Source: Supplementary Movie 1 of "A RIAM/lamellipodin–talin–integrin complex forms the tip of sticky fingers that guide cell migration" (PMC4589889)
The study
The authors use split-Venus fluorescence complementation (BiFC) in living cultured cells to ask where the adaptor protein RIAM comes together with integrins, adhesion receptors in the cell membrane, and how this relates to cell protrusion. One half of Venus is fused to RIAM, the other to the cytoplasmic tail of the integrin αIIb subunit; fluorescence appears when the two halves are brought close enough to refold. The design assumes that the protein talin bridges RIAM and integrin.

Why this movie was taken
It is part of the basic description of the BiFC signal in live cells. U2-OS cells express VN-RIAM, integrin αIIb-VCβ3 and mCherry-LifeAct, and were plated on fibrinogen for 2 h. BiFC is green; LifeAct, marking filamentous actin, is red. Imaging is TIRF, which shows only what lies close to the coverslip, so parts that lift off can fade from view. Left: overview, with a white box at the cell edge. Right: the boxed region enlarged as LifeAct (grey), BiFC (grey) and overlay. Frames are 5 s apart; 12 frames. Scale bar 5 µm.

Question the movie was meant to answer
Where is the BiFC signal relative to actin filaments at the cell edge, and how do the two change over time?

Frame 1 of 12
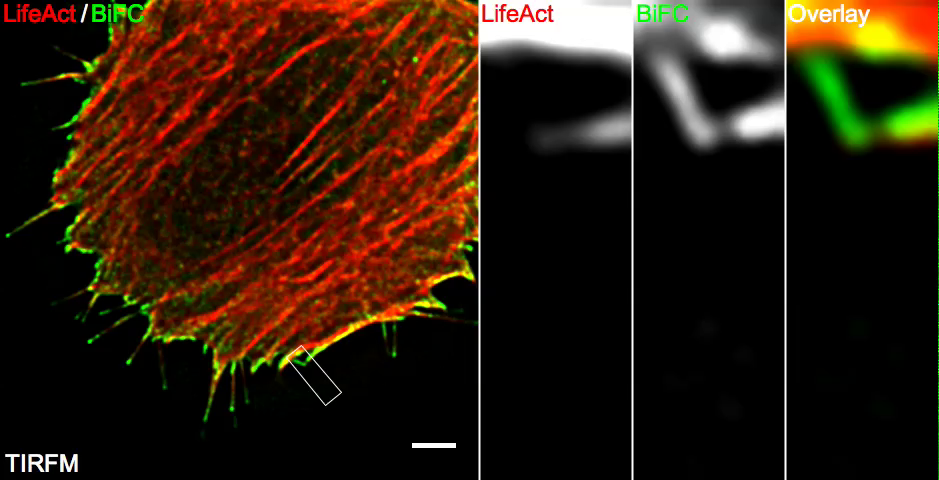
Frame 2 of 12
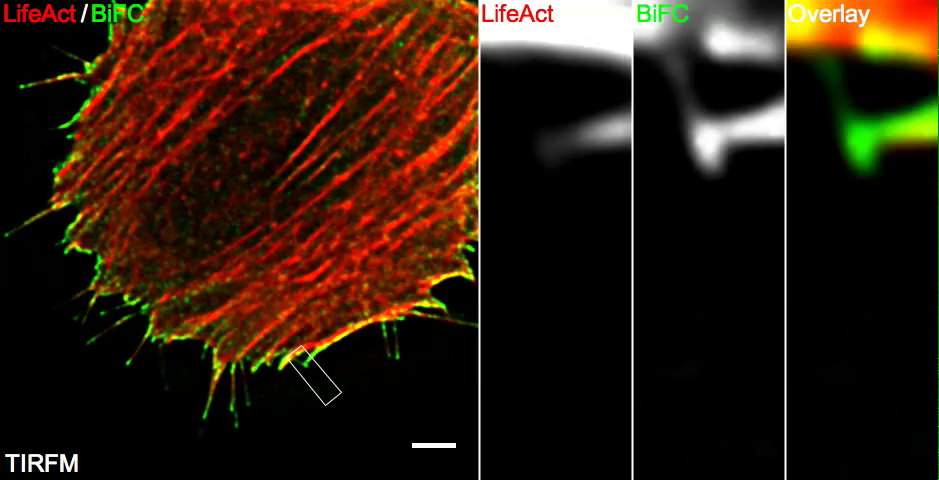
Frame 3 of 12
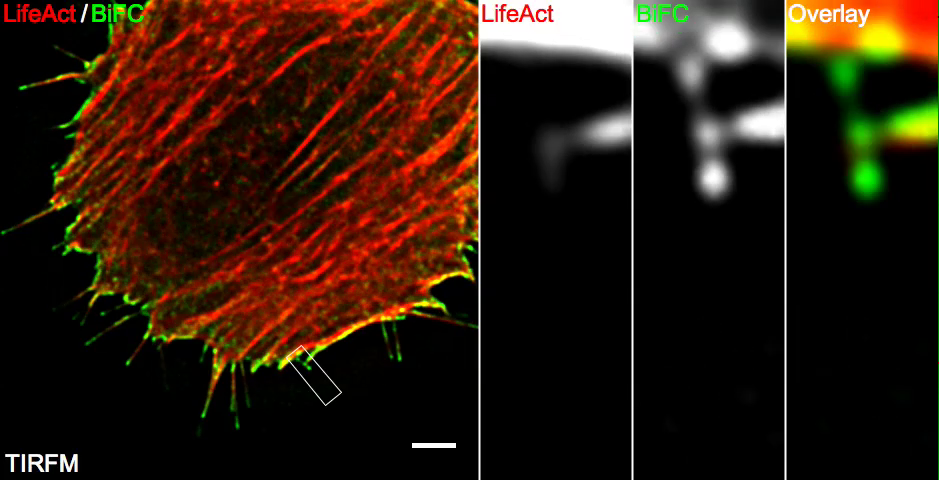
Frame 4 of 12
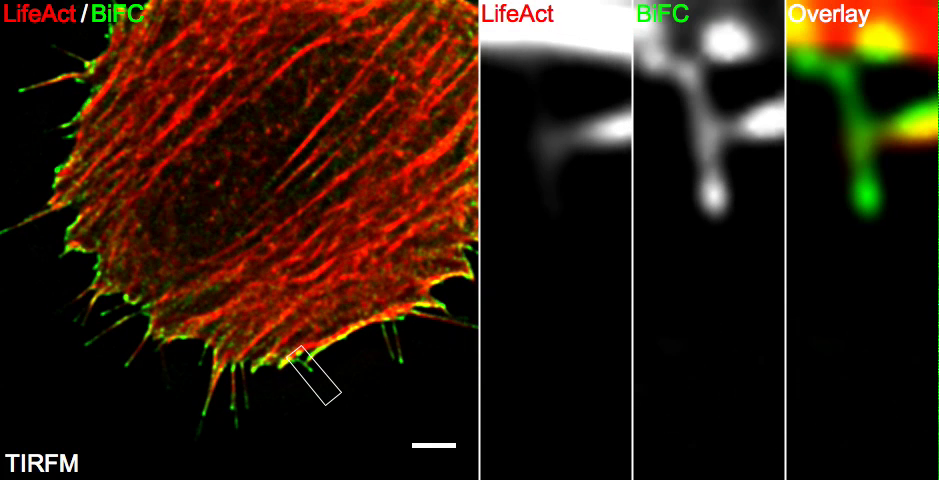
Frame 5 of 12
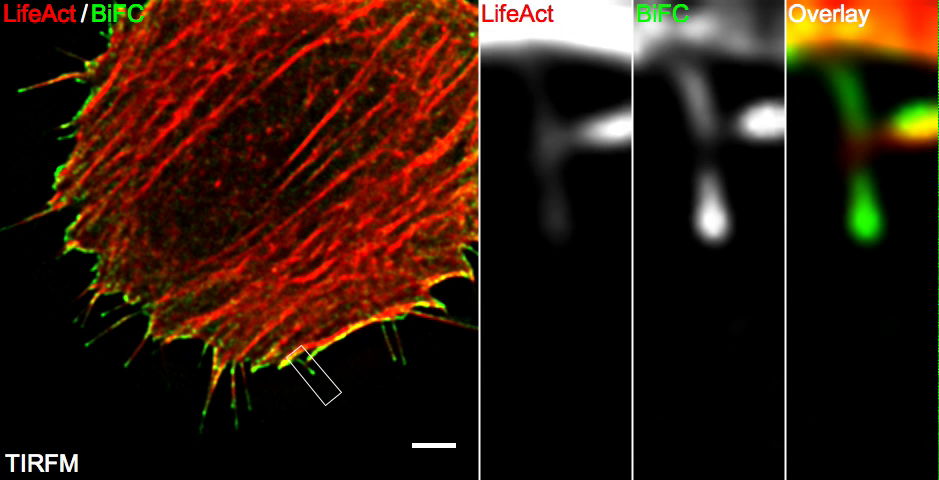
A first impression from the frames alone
Tip may be loaded once with a founder pool of complexes and then grow without visible resupply. Seen: BiFC fills the process in frame 1, gathers at the knob in frame 2 as the process dims, and then rides the growing tip. By frame 7 BiFC is undetectable just beyond the junction, yet the tip stays bright. Known: refolded Venus matures slowly and is practically irreversible, so seconds-scale gain is movement or a detection change. Inference: the tip may retain a packet captured at initiation rather than receive continuous motor delivery. Weak strands in frames 6, 9, 11 and 12 leave room for low-level exchange.

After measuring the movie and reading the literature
Filopodium tip gathers complexes early; resupply remains undecided
In one filopodium, a fluorescent adhesion complex gathers from a curved strand into a knob and rides the growing tip, but the strand refills with more complex, and the movie cannot show whether the tip was loaded only once.

The inference, a tip loaded once and never resupplied, cannot be tested here: it needs tip bleaching, photoconversion of the base, or faster unclipped imaging. The observation itself holds, for one filopodium in one cell.

That filopodium begins as a curved green strand almost without actin signal. Five seconds later the strand has dimmed and a knob has brightened at its bend; the knob becomes the leading tip of a filopodium that grows 3.3 µm in 55 s. Between frames 1 and 2 the process loses about 815 display units while knob and new tip gain about 676; the sum changes by -8% raw or +2% corrected. Movement of existing complex is the simplest reading, since split Venus matures slowly and is practically irreversible. A second arch, frames 10-12, gains a knob similarly, although overall green also rises then. A third outgrowth, frames 7-11, does not show this: a faint actin shaft precedes a clear BiFC tip (by eye).

Several results speak against a single packet. The process refills fivefold by frame 7, and total BiFC rises 64% raw, so complex keeps entering the base, even if it need not reach the tip. From frame 11 to 12 the distal part gains 466 units as process and knob lose 417, which looks like a late transfer to the tip, unless lift-off or an intensity change caused it. The dark gap is weak evidence: the images were deconvolved and nearly all background pixels are exactly zero. Frames are 5 s apart, while Myosin-X at about 0.6 µm/s covers 3 µm in that time, and replacing a tenth of the tip per frame would add only about 7 of 255 grey levels. In its favour, the corrected tip stays near the amount first in the arch. The distal part exceeds the arch by up to 1.75 fold, or not at all, depending on bleaching correction.

Bright tips over dimmer shafts recur in 3 of 5 other movies, the arch-to-knob step in none. In Movie 6 BiFC and talin fade and return together, which fits lift-off from the TIRF field.

Fig. 1b shows this filopodium, apparently from frame 2 on, without a time course of intensity; the passages searched do not discuss supply. The nearest known result is lateral gathering of Myosin-X before outgrowth, with ENA/VASP similar. What is new is only the same gathering with a RIAM-integrin signal.

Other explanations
1. Loaded once and retained without resupply (about 8%). For: corrected tip plateau, dark gap in frames 7-8. Against: strand visible in frames 6, 9, 11 and 12; process refilled; distal signal may exceed the arch; frames 11-12 look like base-to-tip transfer.
2. Continued delivery by motor or diffusion as the dominant source of tip signal (about 20%). For: refilled process, frames 11-12. At 0.6 µm/s, the published Myo10 speed quoted in PMC8456781, cargo covers 3 µm in 5 s, nearly a whole shaft per frame. Replacing 10% of the tip per frame would leave a strand of only about 7 of 255 grey levels, 20% about 15, near the clipped floor. Against: no moving spot is resolved.
3. Detection change: lift-off, frame-wise intensity change, deconvolution and clipping (about 15% as the main cause; certain as a contributor). For: green swing in frames 11-12; in Movie 6 boxed BiFC falls 1130 to 139 and 2179 to 261 with talin falling too, then recovers in 5 s. Against: the tip is bright and advances smoothly in frames 2-7.
4. New Venus maturing at the tip within seconds (about 2%). Complementation of GFP-family fragments is slow and irreversible; the paper notes BiFC maturation takes time.

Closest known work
Nearest: PMC5651867 (opened by keyword). Myo10 moves laterally along the edge, clusters, fuses and starts a filopodium; integrin β1 spreads through the new filopodium and gradually accumulates at the tip. Same: gathering at the initiation site, then tip riding. Left as new: the same gathering seen with a RIAM-integrin BiFC signal, in one event plus one partial; there integrin arrives gradually, not as a packet.
PMC5626553 (opened): ENA and VASP accumulate at the edge before filopodia form; base signal falls as the tip leaves; tip ENA varies over time. Same preloading idea, other proteins, neuronal growth cones.
PMC5077179 (opened): single Myo10 molecules reach tips by diffusion and directed movement, about 1.4 µm/s in smooth runs, so 5 s frames cannot exclude supply.
PMC8456781 (opened): active integrin at tips, inactive along shafts; Myo10 activates rather than transports integrin. Local activation is an alternative to delivery of active complex.
PMC10022686 (opened): lamellipodin is a probable Myo10 cargo, while RIAM is uniform along filopodia.
PMC6597557 (opened): slow, irreversible BiFC.
Searches for tip FRAP and tip precursor coalescence found no direct test of once-only loading.

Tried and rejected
- Duplicate or mismatched frames in the main movie: none; highest BiFC pair correlation 0.913, panel matches overlay in every frame.
- Movie 8, frame 9: its grey BiFC panel is a copy of frame 4 (r = 1.00) and disagrees with its own overlay (r = 0.64), so its apparent tip loss was discarded.
- My automatic tip tracking in Movie 8 caught the panel border (row 227) and was not used; that movie is judged by eye.
- Correcting bleaching with interior green: kept only as one of three options, as that signal is not monotonic and other cell regions rebound less in frame 12.
- Movie 10 (lamellipodin BiFC): tip sum holds at 774-919 in frames 2-6, falls to 264 by frame 8 while the rest stays about 1800-2000. Retention is not permanent there, but it is another complex and lift-off is possible.

